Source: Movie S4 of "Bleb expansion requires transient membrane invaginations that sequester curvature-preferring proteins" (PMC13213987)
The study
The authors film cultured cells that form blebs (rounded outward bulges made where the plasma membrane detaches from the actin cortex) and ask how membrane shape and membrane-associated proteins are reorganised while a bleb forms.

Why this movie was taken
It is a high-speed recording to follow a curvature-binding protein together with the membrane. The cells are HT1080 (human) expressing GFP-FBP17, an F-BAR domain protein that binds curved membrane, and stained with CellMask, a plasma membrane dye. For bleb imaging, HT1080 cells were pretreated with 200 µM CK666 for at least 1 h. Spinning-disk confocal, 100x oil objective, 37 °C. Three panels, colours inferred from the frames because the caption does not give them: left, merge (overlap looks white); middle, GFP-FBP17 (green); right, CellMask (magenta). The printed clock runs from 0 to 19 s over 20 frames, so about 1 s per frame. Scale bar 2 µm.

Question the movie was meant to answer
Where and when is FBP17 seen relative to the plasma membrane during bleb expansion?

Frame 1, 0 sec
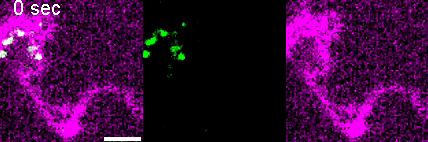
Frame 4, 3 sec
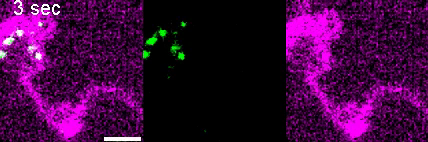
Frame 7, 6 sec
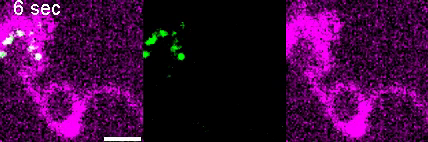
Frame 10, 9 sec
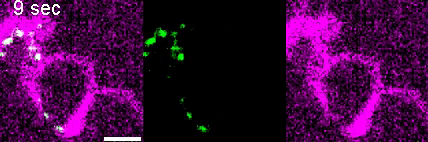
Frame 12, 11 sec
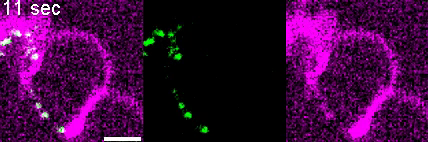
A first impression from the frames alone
Faint FBP17 specks may pre-mark later base sites before any bleb expands. Seen: barely visible FBP17 specks recur from 0 to 6 s beside the cleft, close to where the bright punctum stands at 9-19 s. Another faint speck recurs below the thick region over the same seconds, a few tenths of a micrometre from the small spot that strengthens at 15-19 s. The notes treat base FBP17 as essentially absent at 6 s. Inference: base FBP17 may grow from pre-existing sites, such as small pits or cortical anchors that could also set where attachment gives way, rather than form de novo in response to expansion. The specks are near the display cut-off, so this is tentative.

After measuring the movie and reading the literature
Faint early protein specks, mostly not bleb seeds
In one filmed bleb, faint spots of the curvature-binding protein FBP17 were present before swelling at 2 of the 5 places where clusters later lined the bleb base, but the 3 brightest clusters arose where nothing was visible beforehand.

What is missing comes first. The green panel is clipped, raw data are not available, and no movie tests whether FBP17 foci control where the membrane detaches. The causal half of the idea is therefore untested.

The specks themselves are real. Beside the cleft, a spot exceeds the 99.9th percentile of background in 7 of 7 early frames, about 0.1 µm from the later punctum. Below the membrane-rich region there are two specks: one 0.5 µm from the late spot that mostly fades, and one that coincides with it. Dye leakage is not the cause, since the brightest CellMask pixels carry no green.

Pre-marking does not describe most of this base. Early specks coincide with 2 of 5 late clusters. The other 3, the brightest, show zero displayed signal in frames 1-7, and 79% of late signal lies where the early average is essentially blank. Early and late profiles are uncorrelated (p=0.85), and the specks lie no closer to late peaks than random points (p=0.20), a weak test with three specks. The cleft speck did not grow until 9 s, after dim new signal had appeared nearby at 7 s.

Other movies are mixed. In sm05, 9 of 10 strong base peaks at 18 s started at background; the tenth sat on a bright focus present at 0 s, which was lost or merged by about 30 s. In six expansions of sm10, sm06 and sm03, early FBP17 predicted the later profile once. Against my reading, 5 of 14 later peaks there had raised FBP17 beforehand, and sm06 and sm03 each have an early peak within about 3 px of a later one. Gaps of 3-10 s, moving borders and old bleb remnants limit that test. In sm07 neither of two main sites was pre-marked by FBP17, though Cav1 was already at one, matching the paper's Cav1-first statement.

I favour an ordinary reading: some FBP17 already sits in folds or older sites on the border, as its known association with caveolar clusters would allow, while most base clusters become visible only with expansion. Concave membrane favours blebbing in Dictyostelium, so geometry could bring foci and bleb edges together. This identity is inferred.

The paper shows these frames in Fig. 2C without marking the specks, and Fig. 2F starts counts at zero. Its Discussion already proposes nucleation at attachment points and bleb edges. What is left as new is small: in this bleb, 'de novo' may not cover 2 of 5 sites. Unclipped data over many blebs would decide.

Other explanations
1) General pre-marking, with foci perhaps setting where attachment fails. For: A and F (2 of 5) coincide within about 0.1 µm; 1 of 6 other expansions correlates; 5 of 14 later peaks had raised FBP17 beforehand. Against: B, C, D (3 of 5) and 9 of 10 sm05 peaks; E mostly fades; A shows no growth until 9 s, after dim signal has appeared between A and B at 7 s; 5 of 6 expansions have r from -0.49 to -0.01. Cause untested. 0.10 as a rule. 2) Weak precursors everywhere, hidden by clipping. Cannot be excluded in sm04 or sm07. Against: in movies showing cytoplasm, 9 of 14 later peaks had only 1.13-1.43 times cytoplasm, near the border medians of 1.14-1.37; but 3-10 s gaps, moving borders and hand-placed lines limit this. 0.17. 3) Geometric coincidence: FBP17 sits in concave corners and the bleb ends there, without growth from the same structure. Not separable from the best explanation at this resolution, and included in it. 4) Artefact: noise discs, the bright-CellMask control and frame-to-frame changes speak against it. 0.05.

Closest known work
PMC13213987 (opened, source) is nearest: same data, de novo SBIs, early Cav1, nucleation idea; left over is only that a minority of sites have visible FBP17 beforehand. PMC6925243 (opened in part): FBP17 on caveolae, chiefly rosettes; an ordinary possible identity for the foci; no bleb base. PMC5532237 (opened in part): Dictyostelium blebs favour concave membrane; no BAR protein. PMC12864879 (abstract only): FBP17 senses high curvature on nanostructures. PMC13083957 (abstract only): protein assembly within expanding blebs. None of the entries listed in 6 searches describes FBP17 marking bleb-base sites beforehand.

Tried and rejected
CellMask bleed-through, noise and repeated frames tested and not supported. Early/late correlation: none in the main movie, 1 of 6 elsewhere. A rule that early foci sit at bleb rims could not be tested: sm10 shows 8-13 foci of at least 1.8 times cytoplasm in each of the 4 pre-bleb frames. First sm05 script failed, rerun; its peaks are saturated, and neighbouring peaks may belong to one tubule. sm07: FBP17 starts at 14 and 0.6 and reaches 240 and 214; Cav1 is already 62 at the second site and 19 at the first, and its first frame may not be well before expansion. Corrected from my first draft: the onset at F is 14 s; sm06 and sm03 do show single early peaks near later ones; the sm05 focus does not persist beyond about 24 s.

